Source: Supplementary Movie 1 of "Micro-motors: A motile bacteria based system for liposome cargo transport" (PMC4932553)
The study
The authors mix Escherichia coli with glycolipid-containing liposomes of three size classes (about 100-200 nm, 1-2 µm and 10-20 µm), and examine liposome binding to the bacteria and the movement of the resulting complexes.

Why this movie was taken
It is the reference recording of bacteria without attached liposomes, for comparison with the liposome-loaded cells. The strain is RP437, grown at 32 °C and resuspended in chemotaxis buffer, observed in a closed chamber. It is a single-panel greyscale optical (transmitted-light) view; the paper's tracking microscope was an inverted Nikon with a 40X DIC objective. No fluorescent marker is shown. Coloured dots, lines and numbers are overlays from manual tracking in ImageJ: each colour and number is one tracked cell, and the line is the path it has covered so far. Not every cell is tracked. Contrast was enhanced. Scale bar 5 µm. 100 frames; the frame interval is not stated. Identification rests on file order, the optical view and the absence of a labelled liposome.

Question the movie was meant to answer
How do individual bacteria without cargo behave in this buffer, and what paths, if any, do they follow?

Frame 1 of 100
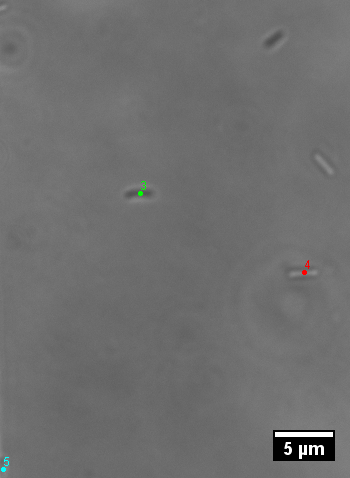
Each rod here is a single E. coli cell, about 2-3 µm long against the scale bar, lying apart from its neighbours in buffer with no visible liposome attached. RP437 is a standard strain with wild-type chemotaxis. From other work, its several flagella are turned by rotary motors driven by proton flow across the inner membrane. Counterclockwise rotation bundles the filaments and pushes the cell forward in a run; when phosphorylated CheY binds the motors, some switch to clockwise, the bundle loosens and the cell tumbles to a new heading. Chemotaxis buffers usually keep cells swimming without supporting growth, so division should matter little. Near a wall, body and bundle counter-rotate against hydrodynamic drag, and runs typically curve into circles.

The movie asks how these cells move without cargo, giving a baseline for the load and drag of liposomes. At this moment the cells point in different directions, with no obvious shared alignment. Some look dark and others bright, and faint rings suggest further objects out of focus, so the cells probably occupy several depths. Cells 3, 4 and 5 have no paths yet, and the flagella are too thin to see here, so a single frame cannot separate swimming cells from drifting, stuck or non-motile ones.

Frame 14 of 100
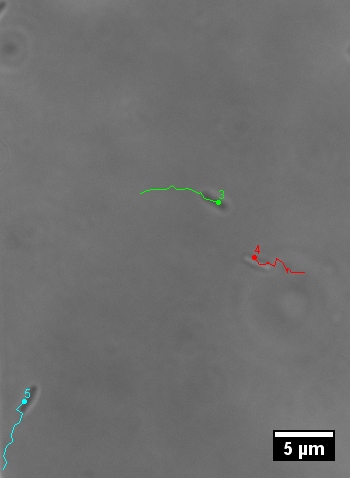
The cells are swimming under their own power: cells 3, 4 and 5 move in three different directions, covering roughly 6.7, 4.5 and 6 µm, and two untracked cells leave the field. Flow would carry them all the same way. Each tracked cell travels roughly along its long axis and keeps its general heading, as expected of a run driven by a flagellar bundle, with no clear tumble.

The bodies of cells 3 and 4 rock from side to side as they advance. This is probably wobble: the body counter-rotates to balance the bundle's torque, and an off-axis bundle makes it precess. Manual clicking probably adds to the small zigzags. Cell 3 bends gently, but too little to show circling. All three stay visible, so they move mostly within one plane, perhaps near a wall.

The faint rings do not move, so they may be debris and are weak support for my earlier suggestion of cells at several depths.

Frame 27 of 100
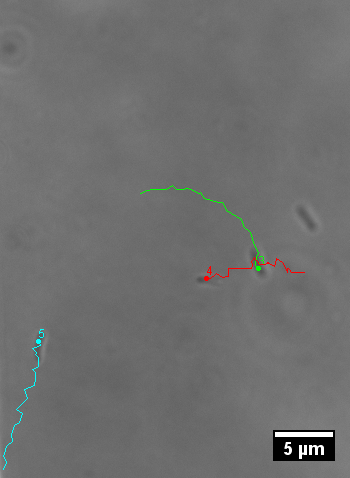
Cell 3 has now drawn out about a quarter circle with a radius near 7 µm, so the gentle bend noted earlier was the start of a real curve. Its body turns gradually with its path and it keeps advancing, about 6.6 µm over this interval, which argues against a tumble. The likely cause is drag from a nearby wall on the counter-rotating body and flagellar bundle, although an off-axis bundle could also bend the run. Cells 4 and 5 advance about 4.5 and 5 µm on much straighter paths, so they probably swim farther from that wall or have differently placed bundles.

An untracked cell enters and runs steadily across the field at a similar pace, its long axis swinging either side of its heading. That supports real body wobble, not just clicking error. Cell 4 shifts from bright to faint to dark, probably changing depth slightly. Cell 3 reaches cell 4's old path only after cell 4 has left, so they do not collide.

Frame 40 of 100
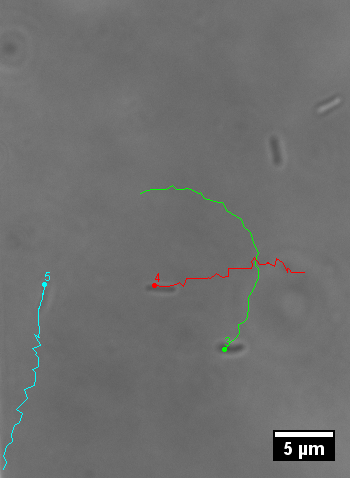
Cell 3 has now swum about half a circle without a break, having turned roughly 180° since the start with the radius still near 7 µm. It adds about 7.5 µm and its body swings round with the path, so this is still one curved run with no tumble. An untracked dark cell bends the same way, clockwise as displayed, though more gently. Shared handedness favours wall drag over chance bundle placement: near a given solid wall, other work shows *E. coli* circling in one sense, because drag on the counter-rotating body and bundle gives a fixed turning torque. Two cells remain thin evidence.

Cells 4 and 5 keep their headings, advancing about 4.5 and 5 µm. Cell 4's body tilts back and forth while its path stays fairly straight, further supporting wobble. Cell 5 fades, probably leaving the focal plane. A bright cell enters and swings its axis sharply; wobble and a starting tumble cannot yet be separated.

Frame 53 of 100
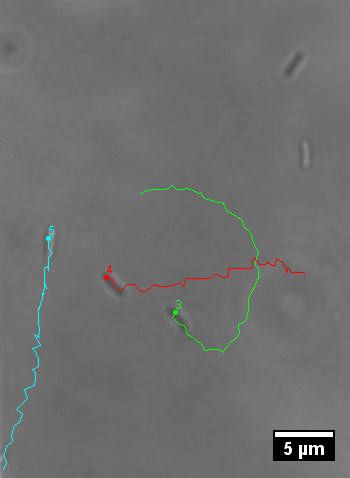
Cell 3 keeps running but now spirals inward. It has turned about 225° in total, and its latest bend has a radius nearer 3-4 µm, so the steady 7 µm arc in my earlier notes no longer holds. It still covers about 5.5 µm and its body follows the bend, so this is not an obvious tumble. It may be swimming closer to the wall, where drag turns it more strongly, although a rearranged flagellar bundle could do the same.

Cell 4, previously straight, drifts into a clockwise bend while its body rocks; wobble makes the size of that turn uncertain. The untracked dark cell also curves clockwise, covering about 7.5 µm.

The bright cell's axis swing resolves into a smooth turn with steady progress, arguing against a tumble. It bends counterclockwise, so handedness is not shared by all cells. Contrast may offer a clue: the clockwise cells are dark, and cell 4 began this bend only after changing from bright to dark. Contrast commonly inverts across the focal plane, so cells turning in opposite senses probably swim at different heights, perhaps under different walls. Cell 5 stays nearly straight and has changed from dark through faint to bright, so it has probably crossed the focal plane.

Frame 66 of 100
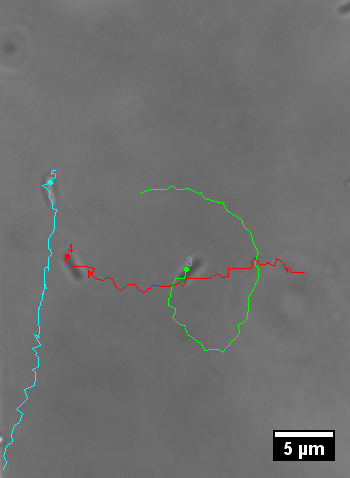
Cell 3 is still on its long clockwise run and has now turned through roughly 315°, nearly a full loop, though its inward spiral keeps the path from closing. Its latest bend has a radius of about 2.5-3 µm. Near-wall circles in other work are most often about 10 µm in radius (PMC13078776), so wall drag may set the sense of turning while a poorly aligned bundle tightens it. Its body turns in quick swings rather than evenly; similar swings have recurred about every five frames since the start, so they are probably wobble added to the curve. It drops to about half speed near frame 56 but the same end keeps leading and it still covers about 4.5 µm, so a full tumble is unlikely. Its marker shifts from front to mid-body, so the track understates its progress.

Cell 4 keeps bending clockwise while its body rocks from steep to shallow and back. The small kink in its track is not a reversal, since its front end keeps advancing. The untracked dark cell also bends clockwise as it leaves.

The bright cell turns almost 90° counterclockwise within about 3 µm, then exits without pausing, so the link between contrast and handedness still holds for it. Cell 5, now bright, runs nearly straight for about 5 µm.

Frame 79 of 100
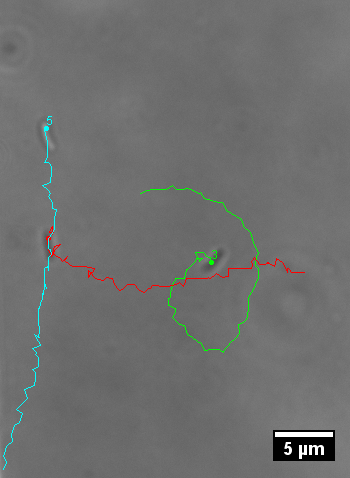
Cell 3 stalls, spins and begins to move with its other end in front. Its body makes one full clockwise turn while its centre advances only about 2 µm, about half its earlier progress; from about frame 70 to 73 the centre barely moves. The end that led the whole earlier run is trailing from about frame 74, so the thrust along the body has changed direction. Flexible hooks let bundles form at either cell pole (PMC6126814), and in other work jammed *E. coli* roll their filaments from tail to head, which turns the body and drives it out tail first (PMC7326100). Cell 3's bundle has therefore probably shifted poles, perhaps after its front caught on the wall or after some motors reversed in a tumble. The smooth, one-way turning fits rolling filaments better than erratic reorientation, but the flagella are not visible. A fixed tether is unlikely, because no point along the body stays in place; a surface-adhered cell filmed in the same study turns about a fixed point near one end.

Cell 4 also slows, moving about 3 µm as its rocking body turns clockwise toward cell 5's old path, which cell 5 has already left. Cell 5 keeps running nearly straight for about 4.5 µm, so cell 3's lost thrust is specific to that cell or its contact with the wall, not a general loss of motor power. Even without visible cargo, steady progress can break down.

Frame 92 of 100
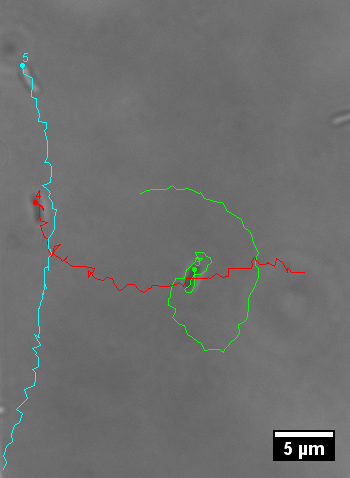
Cell 3 regains thrust and now swims with its former rear end in front, so the bundle has probably settled at the opposite pole. It runs about 3 µm back toward its earlier path, then stalls again: the body pivots clockwise through roughly half a turn while its centre slips sideways and slightly backward by about 0.6 µm. It then heads back about 1.3 µm with this same new end leading. The recovery and the moving pivot weaken the idea of a lasting attachment to the wall. A second brief catch, or a newly formed bundle that is still unstable, could explain the pivot; wall drag alone seems a weak explanation for so tight a turn.

Cell 4's clockwise bend eases: it holds a steadier heading for about 3.5 µm, roughly parallel to cell 5's path, while its body rocks to and fro, consistent with wobble.

Cell 5 covers about 5 µm and bends slightly counterclockwise. The near-straight stretches seen so far add up to a shallow counterclockwise arc, opposite in sense to cell 3's, and the cell is now bright where cell 3 is dark.

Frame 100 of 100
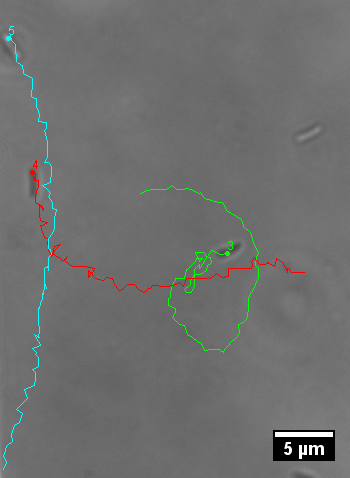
Cell 3 is running again, with its former rear end still in front. Its body advances about 4 µm in eight frames, as fast per frame as on its first wide arc, so its thrust is restored whichever end leads. It still bends clockwise, by roughly 50-60°. The handedness has survived the change of leading end, which favours drag from a nearby wall over an off-axis bundle fixed at one place on the body. The spin and U-turn were therefore a passing disruption that left the cell pointing its other end forward. Filaments rolling after a catch and re-bundling after a tumble would both fit, and the unknown frame interval prevents timing it.

An untracked bright cell wobbles clearly: its axis swings repeatedly from shallow to steep and back while it advances steadily about 3 µm. With no track drawn on it, clicking error cannot explain this.

Cell 4 also rocks, about once every five to six frames, while holding its heading for about 2 µm, and cell 5 extends its counterclockwise arc by about 3 µm.

Without visible cargo, these cells swim persistently along individually curved, wobbling paths, probably shaped by bundle geometry and nearby walls. Loaded cells should be compared against that spread, because curvature, a brief stall or a change of leading end need not indicate cargo.

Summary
Each *E. coli* cell swims by itself, probably driven by a bundle of rotating flagella too thin to see here; known proton-driven motors turn the filaments while the body counter-rotates. Times are frame numbers, as the interval is not given.

By frame 14, cells 3, 4 and 5 were moving in different directions along their body axes, which excludes common flow. Cell 3 ran clockwise on an arc of about 7 µm radius until frame 40, then tightened to about 3 µm by frames 53-66. Around frames 67-79 it nearly stopped and its body made a full clockwise turn. It came out with its former rear end in front, ran about 3 µm, pivoted again by frame 92 and was running at its first speed by frame 100. Cell 4 went fairly straight until about frame 40, bent clockwise until about frame 79, then held a steadier heading. Cell 5 kept one long, shallow counterclockwise arc throughout. Bodies rocked as they advanced, probably because an off-axis bundle makes them wobble. Wall drag and bundle geometry are the likely causes of curvature; neither was seen directly.

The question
Partly answered. Cells without visible cargo are motile and persistent, but follow no common path. Frame 27 shows cell 3 curving while 4 and 5 go straighter; frame 53 shows its inward turn; frames 66-79 its stall and change of leading end; frame 100 all three full paths. Cell 5 ends about 36 µm from its start. Cell 3 swims a similar or longer path but ends only about 9 µm away, because it loops. The movie cannot give speeds, tumble rates or distance from walls, and three tracked cells do not define a population. It also cannot exclude bound 100-200 nm liposomes, which could be too small to see here.

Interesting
1. Cells turn in both senses, and the sense goes with contrast. Cell 3, cell 4 once dark, and an untracked dark cell turn clockwise; two untracked bright cells turn counterclockwise, as does cell 5, which is bright from about frame 50 but dark in roughly its first 20 frames. Contrast commonly inverts across focus, so the two groups probably swim at different heights. Near a solid wall *E. coli* circles in one sense, and near a liquid-air interface in the other (PMC4438609), so opposite or different boundaries could explain the split. The difference is clear; the cause is uncertain. Track cells in 3D at known heights above each wall.

2. Cell 3 stalls, spins and leaves with its other end leading (frames 66-100). The swap is clear from following the body frame by frame; its cause is unknown. Its bundle may have moved to the other pole after a tumble or after the front caught on the wall. In other work, jammed *cheY* mutants reverse this way without motor switching (PMC7326100). Image labelled flagella at high speed in the wild type and a *cheY* mutant, in ordinary and non-stick chambers: swaps in the mutant would show that motor reversal is not needed, and their loss on passivated walls would favour catching.

3. Bodies rock during forward runs, about every five to six frames in cells 3 and 4, and also in the untracked cell near frame 100. I am fairly confident this is wobble, though sparse sampling may disguise its rate. Record at a known, high frame rate with labelled flagella, then test whether attached liposomes change wobble amplitude or frequency by adding drag.

